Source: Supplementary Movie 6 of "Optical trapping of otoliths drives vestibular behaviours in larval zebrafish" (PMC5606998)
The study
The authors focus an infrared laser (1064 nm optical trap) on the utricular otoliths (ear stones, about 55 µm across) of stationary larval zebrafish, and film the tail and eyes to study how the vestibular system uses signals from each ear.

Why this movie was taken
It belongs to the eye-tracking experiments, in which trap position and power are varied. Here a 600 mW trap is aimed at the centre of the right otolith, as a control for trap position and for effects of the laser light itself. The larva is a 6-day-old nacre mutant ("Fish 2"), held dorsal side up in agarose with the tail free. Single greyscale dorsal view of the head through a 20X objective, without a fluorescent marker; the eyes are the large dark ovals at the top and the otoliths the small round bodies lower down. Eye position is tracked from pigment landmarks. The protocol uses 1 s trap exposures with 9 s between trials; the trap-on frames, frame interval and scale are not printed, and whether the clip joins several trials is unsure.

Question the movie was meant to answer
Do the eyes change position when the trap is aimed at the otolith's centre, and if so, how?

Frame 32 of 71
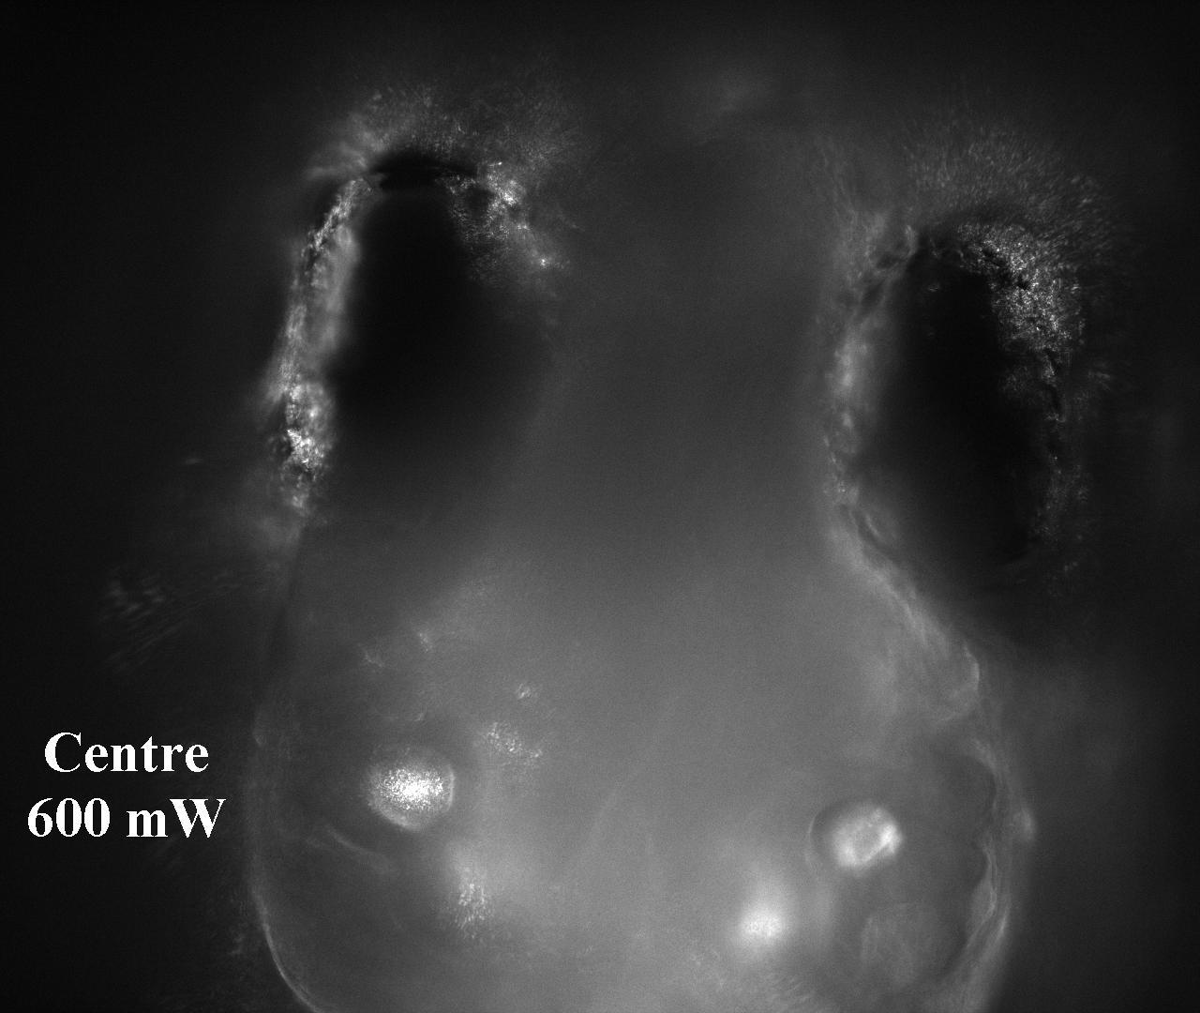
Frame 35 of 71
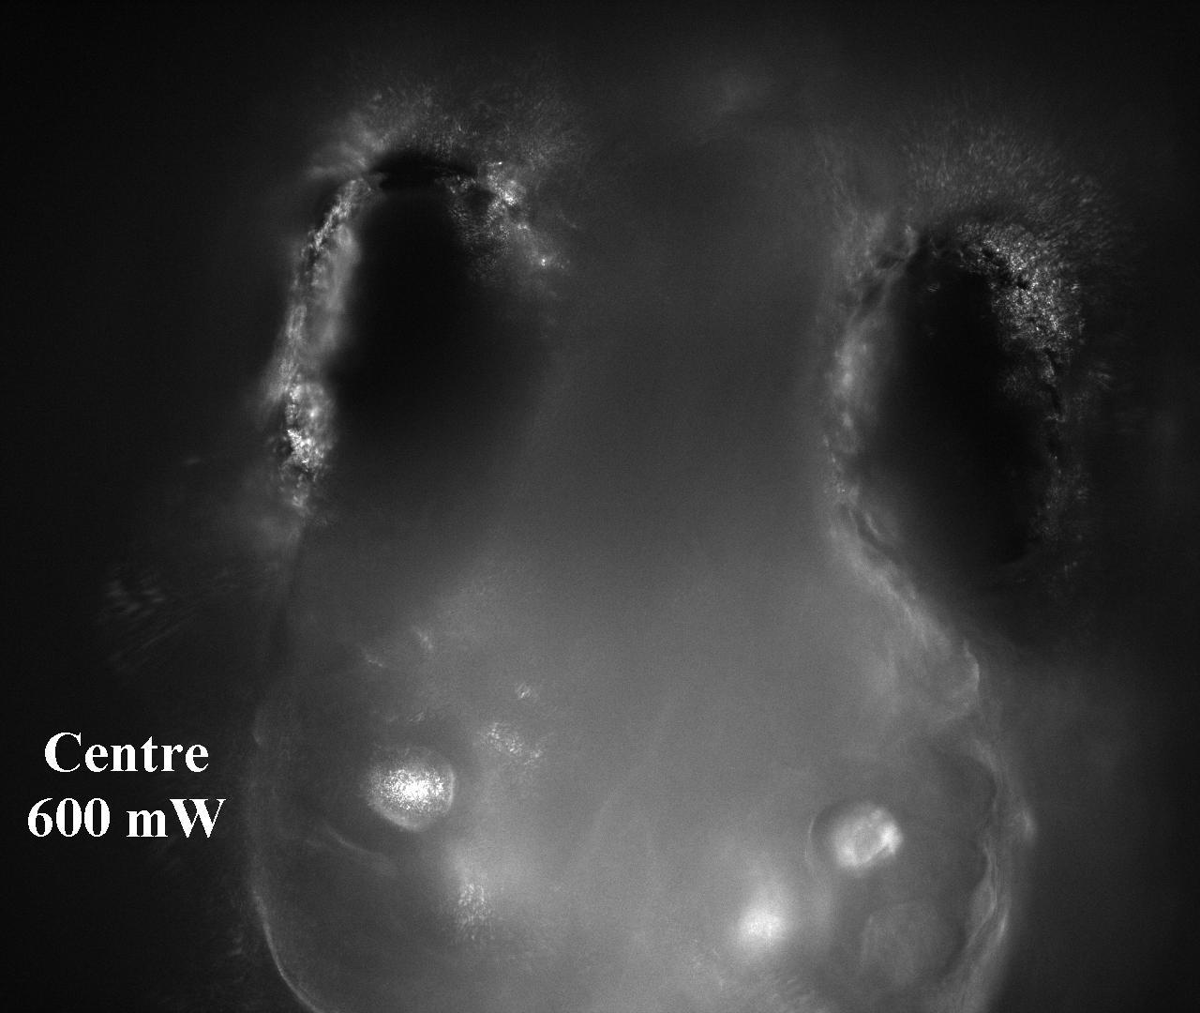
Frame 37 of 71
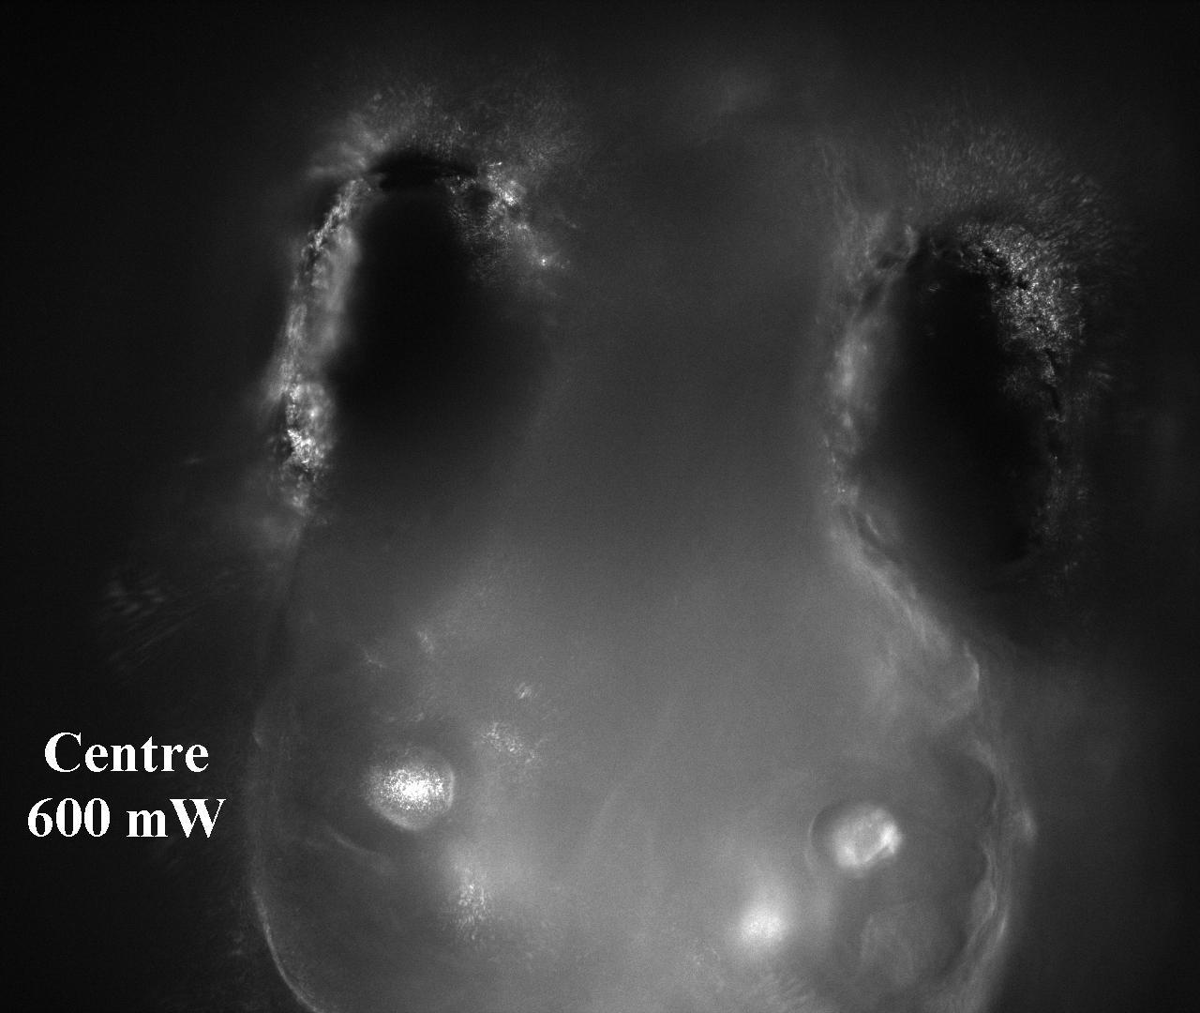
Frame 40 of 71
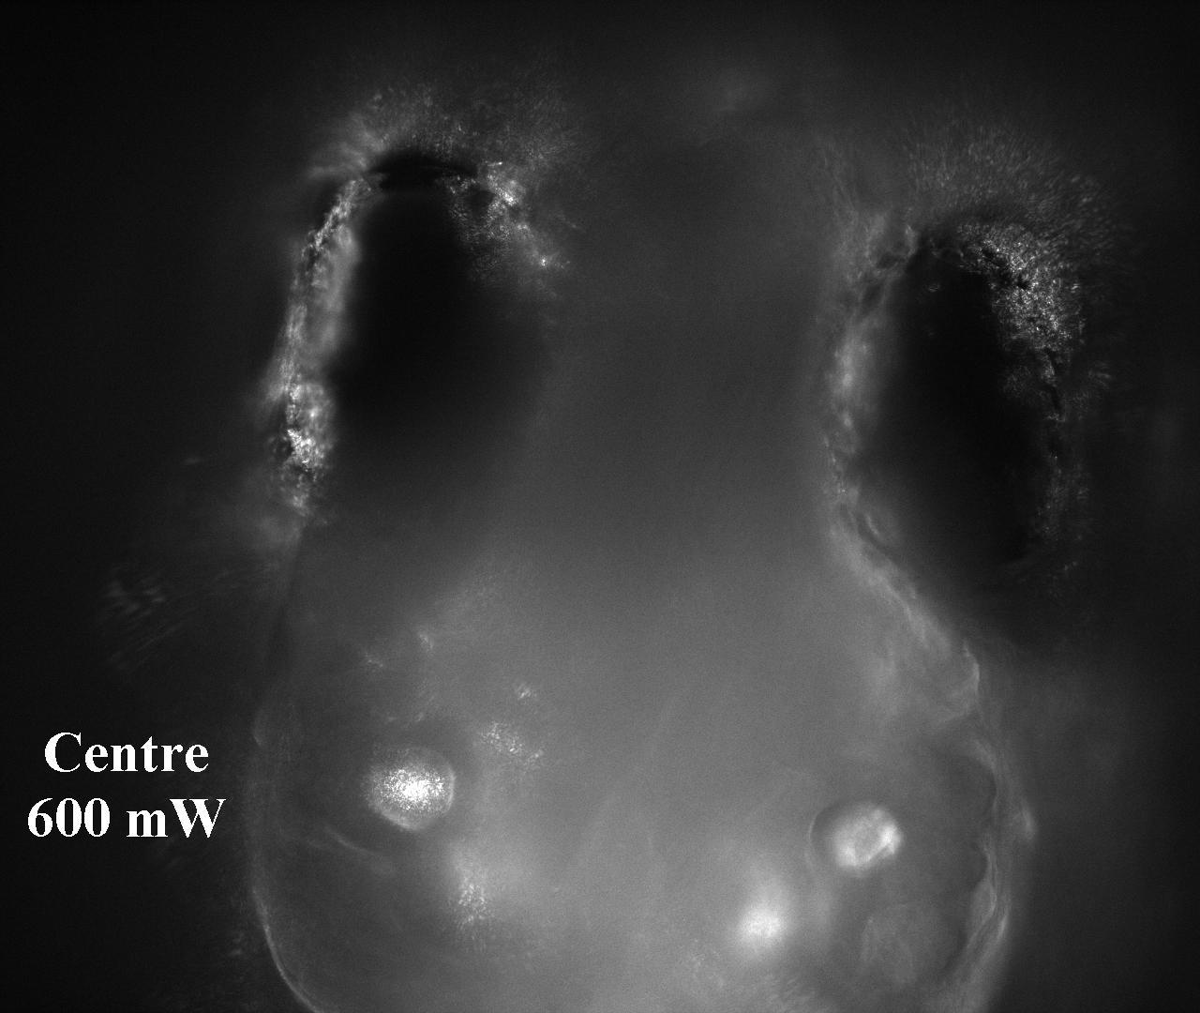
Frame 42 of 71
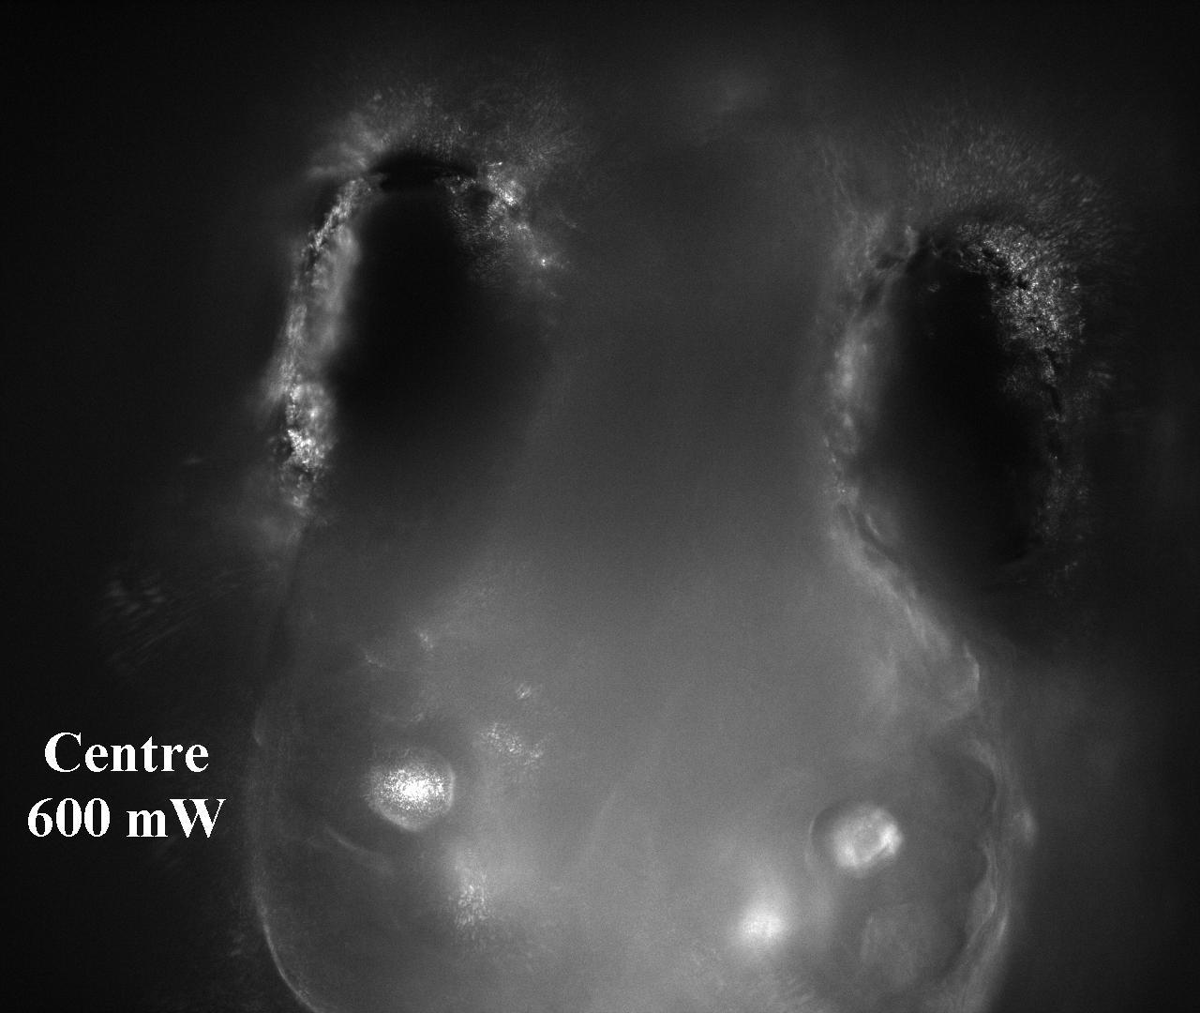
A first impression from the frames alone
A rhythmic pulse, probably the heartbeat, quickens during the centred trap and then recovers, although the eyes do not respond. Seen in the frames: the hindbrain and one ear region brighten and dim about every 6.2 frames before the beam, about every 4.8 frames at the quickest around switch-off, and about every 6 frames again by the end. If the exposure is the 1 s protocol pulse (about 50 ms per frame), the earlier rate is about 3.3 per second, plausible for a larval zebrafish heart. Inference: the trap may change heart rate, through warming, light detection, arousal or vestibulo-autonomic input, without producing an eye reflex. An eye-only control would miss this. The heart is not in view and only a few pulses fall in each phase, so a spontaneous fluctuation is possible.

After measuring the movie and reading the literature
Fish heart speeds up during a laser control
When an infrared laser was aimed at the centre of a young zebrafish's ear stone as a "nothing happens" control, the eyes barely moved, but a pulse that is probably the heartbeat sped up by about a quarter within a second and then slowed again; a second fish given the same control showed no such change.

The limits come first. The centre-trap result is one trial in one fish; the only other centre-trap clip shows no net change, and no movie has a laser-off trial. The cause is untested.

A centre-aimed trap is this paper's control: full infrared power, no useful sideways force on the ear stone. The authors report no response, and for the eyes that is nearly true: landmarks move at most 0.6 pixel, against 8-9 with the trap on the edge.

Yet the caudal hindbrain and the tissue of the unlit ear carry a regular pulse. At the stated 20 Hz it runs at 3.2 Hz before the laser, 4.06 Hz late in the exposure and just after, then 3.5 Hz, and gains a whole beat on its earlier rhythm. The two halves of the baseline differ by only 0.2 Hz. A patch on the other side of the head agrees, a forebrain patch has no such rhythm, and the pulse stays fast after the beam is off. The first reader's observation is confirmed.

Is it the heart? Probably. The rate fits, and tail movies, filmed from below, show two adjacent spots between the otoliths beating at 3-4 Hz. The heart is not in view in Movie 6.

Does it repeat? Of nine measurable clips, six show a clear rise: this one, the 400 and 600 mW edge traps in Movie 5, the lateral and double traps in Movie 4, and the lateral trap in Movie 3. Three do not: the 200 mW edge trap, the medial trap and the Movie 3 centre trap. Centre traps alone: one of two.

Why? Heat is my leading explanation, at about even odds. A rough calculation gives one to two and a half degrees of warming 200-300 µm away after a second, with a lingering tail, near what is needed, and it would spare the eyes. But the three negative clips, two of them at full power, fit a vestibular reflex better, because they are those in which the tail is not driven at onset or only weakly. Movie 6 fits heat better than reflex. The pixels cannot decide.

The paper plots eye and tail angles only and, in what I read, says nothing of heart rate. A referee objected that the centre trap does not control for the light itself; this bears on that objection without settling it. The nearest opened work, infrared on rat canals, lowers heart rate at first. This is a new case of a known kind. The decisive test is sham trials, equal-power beams beside the otolith, and larvae without utricular otoliths, with the heart in view.

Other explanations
1. Vestibulo-autonomic reflex, about 25%. For: in Movie 4 lateral and double traps, which move the tail at onset (Fig. 3e-g), raise the rate and the medial trap, which does not, barely does; in Movie 3 lateral rises and centre does not. So 5 of the 7 clips outside Movie 6 and the 200 mW clip follow the reflex pattern. Against: Movie 6, where the eyes hardly respond yet the gain equals the 400 mW edge trap. Hair cells might still be excited by infrared light without net force, as a referee argued.

2. Arousal or neural detection of heat or light, about 20%, overlapping with the heat account. For: fast onset, no force needed. Against: no direct evidence; Fig. 3d shows zero swim probability for centre traps.

3. Spontaneous fluctuation, about 20% for Movie 6 alone, lower for all six rises together. For: few beats, baselines from 3.1 to 4.1 Hz, no sham clip. Against: within-baseline change 0.20 Hz against 0.86 Hz; pooled pre-laser intervals 6.17±0.35 frames, n=25.

4. Laser-step image artefact, under 3%. Against: other-side patch agrees, pre-laser template gives the same trace, and the rhythm stays fast with the beam off.

5. Breathing or gill movement, about 10% for Movie 6. Against: the beating pair of spots in Movies 3 and 4.

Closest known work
Nearest paper opened: PMC8193737 (passages): pulsed 1,863 nm infrared on rat semicircular canals changes heart rate and blood pressure. Same: infrared on a vestibular organ alters the heart. Differs: rat, canals, and the first effect is a FALL. Left as new: a transient RISE in larval zebrafish during otolith trapping, including one centre-trap trial with almost no eye response.

PMC7705743 (opened, passages): Bio-Opto-Acoustics otolith stimulation; heartbeat appears only as a source of low-frequency otolith motion; no laser effect on rate in those passages.

PMC12643975 (abstract opening only): near-infrared fibre pacing of zebrafish embryo hearts; aimed at the heart on purpose.

PMC4701665 (abstract opening only): adult zebrafish heart under temperature change; slow, whole-body.

PMC7729299 (abstract opening only): an aversive chemical raises larval heart rate; supports the arousal rival.

No paper reporting heart-rate change during otolith trapping was found in 10 searches of open papers.

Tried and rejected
Measurements that went against the reading: Movie 3 centre, no net rise; Movie 4 medial and Movie 5 200 mW, not clear; Movie 5 400 mW exceeding 600 mW; the strip behind the eye carrying no clean rhythm in any clip; the other-side patch failing to follow in Movie 5 400 mW (2.54 Hz, R2 0.1).

Other:
- Box-mean brightness: too noisy; replaced by principal components.
- First eye-registration script failed; redone.
- Movie 2: no heart signal isolated.
- Zero-crossing rates in Movies 3 and 4 wobble; in Movie 3 centre they read +13% in the first half-second, then a dip. The windowed fit shows no net rise, so the clip is counted as negative.
- Dose curve not claimed: background laser leak in Movie 5 rises about 0.7, 0.8 and 0.3 grey levels for 600, 400 and 200 mW, so label and light do not scale.
- Movie 5 part 1: beam on 10 frames, and the eye jumps as it ends. A cut or a true 0.5 s exposure could not be told apart.
- Could not be run: sham trials, beam beside the otolith, temperature, autonomic block.

